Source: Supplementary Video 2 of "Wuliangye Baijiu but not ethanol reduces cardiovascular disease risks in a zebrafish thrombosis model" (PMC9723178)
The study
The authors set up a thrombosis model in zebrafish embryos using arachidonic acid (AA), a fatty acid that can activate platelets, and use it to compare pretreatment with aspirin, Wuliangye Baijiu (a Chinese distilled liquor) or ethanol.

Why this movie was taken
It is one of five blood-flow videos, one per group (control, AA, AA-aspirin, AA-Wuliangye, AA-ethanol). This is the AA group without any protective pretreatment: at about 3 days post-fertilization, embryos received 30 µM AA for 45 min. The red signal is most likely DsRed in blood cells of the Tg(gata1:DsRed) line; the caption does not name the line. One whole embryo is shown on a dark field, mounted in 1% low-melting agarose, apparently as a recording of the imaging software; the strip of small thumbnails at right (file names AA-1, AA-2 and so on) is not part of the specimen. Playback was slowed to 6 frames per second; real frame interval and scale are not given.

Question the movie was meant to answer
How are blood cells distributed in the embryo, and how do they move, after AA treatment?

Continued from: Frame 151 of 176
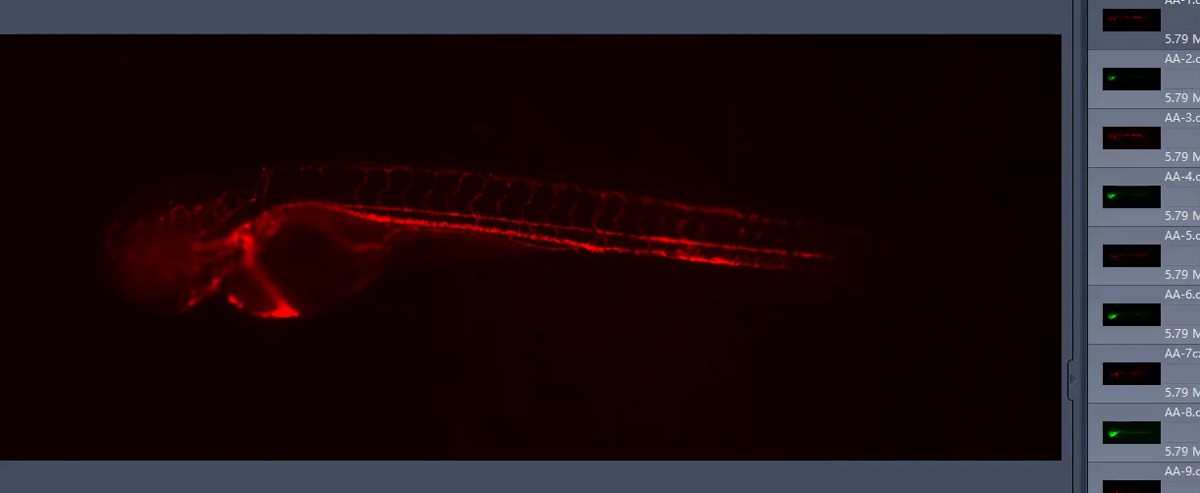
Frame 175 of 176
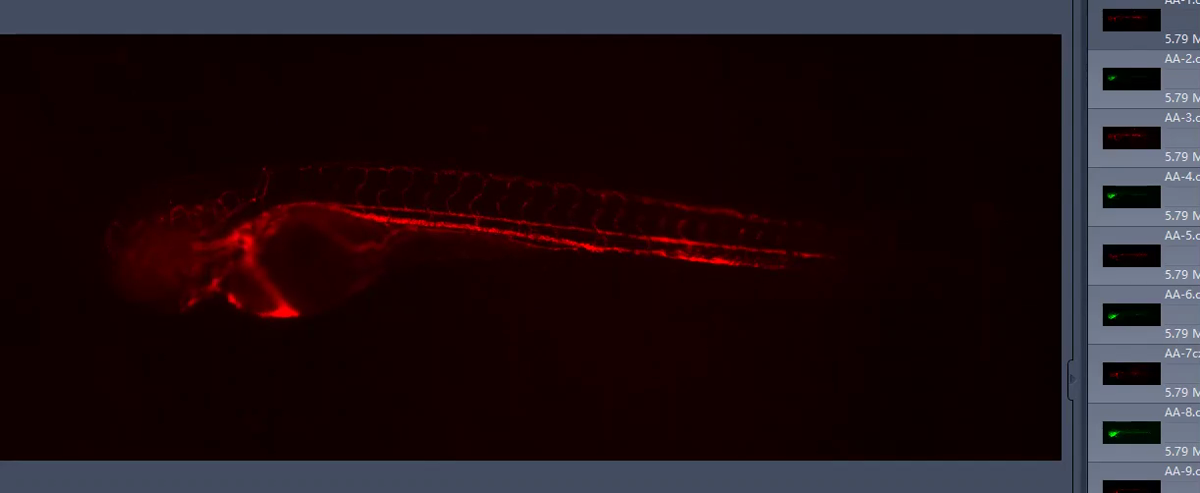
The heart is still beating at the end of the recording, and the current frame catches its venous inlet refilling. Two emptyings occur in this interval. In the first, a thin strand of red cells breaks away from the wedge and joins the streak ahead, which brightens. In the second, the tongue is lost, leaving the wedge compact, and it has since partly regrown. Cells therefore probably pass forward at each beat, but very few of them.

In the posterior cardinal vein, cells have crept headward by about a tenth of the spacing between segmental vessels. Across the movie this adds up to somewhat under one spacing in about thirteen beats, while the control embryo's venous cells cover a fifth to a half of one between successive images. This AA-treated embryo thus has a beating but nearly empty heart and very slow, correctly directed trunk flow, with no visible growth of a blockage. The tail, probably a still picture, is untested. Thrombocyte obstruction is one explanation and weak output another; one embryo without a thrombocyte marker cannot decide.

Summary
After AA, the heart beats but holds few red cells, and trunk blood circulates very slowly. Red cells, probably gata1:DsRed erythrocytes, crowd the axial vessels, the common cardinal vein and a wedge at the heart's venous inlet (frames 1–175). The chamber space is no brighter than head tissue, whereas the control's heart is packed.

The inlet loses its forward tongue of cells about thirteen times, mostly 12–15 frames apart. The streak ahead tends to brighten as the tongue is lost. Near frames 58–60, 85–87, 127–132 and 154–156, a strand separates from the wedge and joins the streak, so cells probably move forward at each beat. Camera images are held for three frames or more; 4–9 and 127–132 are each almost certainly one image.

Cells creep headward in the posterior cardinal vein and tailward in the aorta. They climb some segmental vessels, descend others, and move down the common cardinal vein toward the heart. Over the movie, venous cells cover about 0.6–0.85 of the spacing between segmental vessels. No blockage visibly grows. Past mid-trunk every vessel stops changing at one straight edge, so the tail is probably a still picture and does not report flow.

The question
Distribution is answered for the whole embryo, as a snapshot in the tail: red cells fill the vessels but hardly fill the heart. Published AA-treated larvae also lose cardiac red cells and gain tail red cells (PMC10198549).

Movement is answered for the head-side half. Flow is directed normally but venous cells advance roughly 25 times less per image than in the control movie (about 0.2–0.45 against 5–12 pixels), if both were recorded at the same rate and magnification. By the same measure the aspirin embryo's vein is about two to three times faster than this one. Slow flow after AA agrees with other work (PMC11051058). With one embryo per movie, these comparisons are only illustrative. Clots are not shown, absolute speed needs the real interval and scale, and tail flow is untested.

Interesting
1. The heart beats fairly regularly, at about 13 frames per beat against roughly 12 in the control, yet flow is far slower. Low filling or small stroke volume could therefore matter more than rate. Sampling is sparse, so confidence is moderate. Fast imaging of both chambers with timestamps, in control and AA embryos, would test it.

2. The wedge's core and the streak persist while small strands pass between them. Continual replacement or adherent cells could explain this; persistence is certain, its cause is not. Photoconverting red cells in the wedge would show whether they leave, and cd41:GFP would show whether thrombocytes hold them there.

3. Venous creep is slowest toward the join in the image and faster nearer the head. Segmental veins adding blood would explain this, and the control vein shows a similar gradient; an obstructed tail could add to it. Live imaging of the tail with a thrombocyte marker and a vessel marker such as kdrl:GFP would separate these.

